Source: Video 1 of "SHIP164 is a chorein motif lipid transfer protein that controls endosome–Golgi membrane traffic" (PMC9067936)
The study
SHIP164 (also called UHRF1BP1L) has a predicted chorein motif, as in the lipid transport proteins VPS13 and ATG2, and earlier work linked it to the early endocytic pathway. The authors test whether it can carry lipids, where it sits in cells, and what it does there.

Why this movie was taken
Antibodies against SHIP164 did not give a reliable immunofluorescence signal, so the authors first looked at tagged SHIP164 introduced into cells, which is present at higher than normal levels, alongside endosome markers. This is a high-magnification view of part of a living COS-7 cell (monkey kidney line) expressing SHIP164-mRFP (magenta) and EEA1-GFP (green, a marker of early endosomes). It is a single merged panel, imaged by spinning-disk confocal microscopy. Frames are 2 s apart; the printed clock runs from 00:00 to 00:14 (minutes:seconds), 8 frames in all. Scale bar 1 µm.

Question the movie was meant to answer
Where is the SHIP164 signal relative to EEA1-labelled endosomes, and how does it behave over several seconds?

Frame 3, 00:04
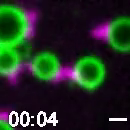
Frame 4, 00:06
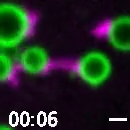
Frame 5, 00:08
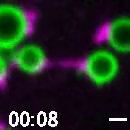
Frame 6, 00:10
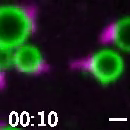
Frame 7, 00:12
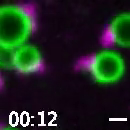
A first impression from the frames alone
SHIP164 cluster stretches, necks, parts and slowly shortens, like a viscoelastic material. Frames: the patch becomes a dim bridge as the gap grows from about 0.8 to 2.3 µm, apparently parts by 00:10, and the partner's tail then shortens from about 1.2 to 0.8 µm over about 4 s while thickening into a clump. The tail is straight while bridging and appears slightly bent at its free tip at 00:12, as expected when tension is lost. No string of beads is left in the break. Inference: the material is cohesive with slow relaxation, fitting a crosslinked vesicle cluster or viscous condensate better than a very fluid droplet. A retracting tubule remains possible.

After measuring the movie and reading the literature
Overexpressed SHIP164 patch stretches, parts and shortens
In one event, a patch of overexpressed SHIP164 joining two endosomes is drawn into a thin bridge and parts, and the longer of the two stubs then shortens over 4 s; the source paper shows this event as fission and its authors later called such behaviour liquid-like, while elastic behaviour is untested.

What cannot be tested comes first. Telling a viscous from a viscoelastic cluster needs fast imaging of many breaks, bleaching of half a bridge, or EM or a membrane dye on a bridge. None is available, and only 1 break in 1 cell can be followed.

The event itself is real. As two early endosomes move apart, the SHIP164 patch between them is drawn out. The gap between ring peaks grows from 1.35 µm at 4 s to 2.83 µm at 8 s, and the dimmest point of the bridge falls from about 160 to 40 grey levels, near its left end. By 10 s the gap is at background: 25% of the 8 s neck would have been detected, 10% would not. The right-hand tail then shortens from 1.42 to 0.97 µm in 4 s and becomes rounder, while the signal on its side stays steady.

Several measurements go against a simple recoil story. The left stub shortens from 0.84 to 0.67 µm and then stops, so 1 of 2 stubs shows the steady shortening. Left-side signal dips by about a quarter and partly recovers. A patch on the upper-right endosome, with no break, also shortened by about 0.2 µm, but mostly before 10 s; from 10 to 14 s it changed by 0.02 µm. That favours a link between the break and the right tail's shortening, as one tail against one control.

Cohesion is well supported, and EM of similar patches in the paper shows packed small vesicles with an anchoring matrix. Elasticity is not supported. A simple viscous thread with the observed shortening would need roughly 20 s to bead (inference, assumed radius), and the bridge is at the blur limit, so slow rounding and missing beads are uninformative. A tubule or motor transport remains possible; SHIP164 binds dynein light chain.

The core is already in print. Fig. 2D shows this event and calls it fission, and the text says foci change shape, divide and coalesce. A 2025 paper from the same line of work cites this video as expected of a compartment with liquid-like properties. What remains new is a measurement of thinning and shortening in one event. The large patches result from overexpression, and Video 2 cannot test the effect.

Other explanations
1. Viscoelastic or crosslinked cluster with elastic recoil, a variant of the above: about 12%. For: stretches without fragmenting; bend at 12 s. Against: no fast recoil seen, though 2 s frames would miss it; slow rounding is equally viscous; the bend is one frame.
2. Single membrane tubule that breaks and retracts: about 10%. For: thin straight bridge at the blur limit; a later paper links SHIP164 to endosome buds; endogenous clusters contain short tubules. Against: EM of similar patches shows mainly vesicles; the bridge thins continuously from a broad patch.
3. Motor-driven vesicle movement, so the shortening is transport: about 10%; may act together with the others. For: SHIP164 binds dynein light chain; endosomes separate directionally. Against: nothing direct.
4. Defocus or bleaching mimicking a break: under 5%. Right-side signal and ring sizes are steady. A strand at 10% of the neck is not excluded.
5. Ordinary reshaping or rotation: not excluded. The unbroken patch shortened by about 0.2 µm, mostly before 10 s; in 10-14 s it changed by 0.02 µm against 0.45 µm for the right tail. This favours a link to the break, but is 1 against 1.

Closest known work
Nearest: PMC12583604 (EMBO J 2025, opened). It cites Video 1 of the source and Fig. 8E, proposes that BLTP3 isoforms (BLTP3B is SHIP164) nucleate biomolecular condensates, and says fission is 'as expected for a compartment with liquid-like properties'. Same event, nearly the same reading. Left over: the measured thinning and post-break shortening, and the elastic claim, which is untested.
PMC9067936 (source, opened): same event called fission; no material reading or shortening measured.
PMC7801664 (opened): synapsin-synaptophysin vesicle clusters in COS-7 cells are round, fuse and recover after bleaching; other proteins, no pulled bridge in the passages read.
PMC9884207 (opened): no match for SHIP164, fission, stretch or deform.
PMC10987540 (opened): SHIP164 at endosome buds; bears on the tubule rival.
PMC8514506 (abstract only): condensates are viscoelastic, measured with optical traps; other systems.

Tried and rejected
Defocus or bleaching: rejected. Strand of 25% of the neck or more after 10 s: rejected; 10% not. First null for that test was contaminated by clock and scale bar; redone in clean areas. My earlier statement that the unbroken patch shortened in the same seconds as the tail was too strong: most of it came before 10 s. Constant total signal also narrowed: right side steady, left side not. Width as a material measure and bead search: limited by blur. Second link, left of the middle endosome: leaves the frame, so no second break could be counted. Video 2 unsuitable. Searches for stretched vesicle-condensate bridges: no direct match.

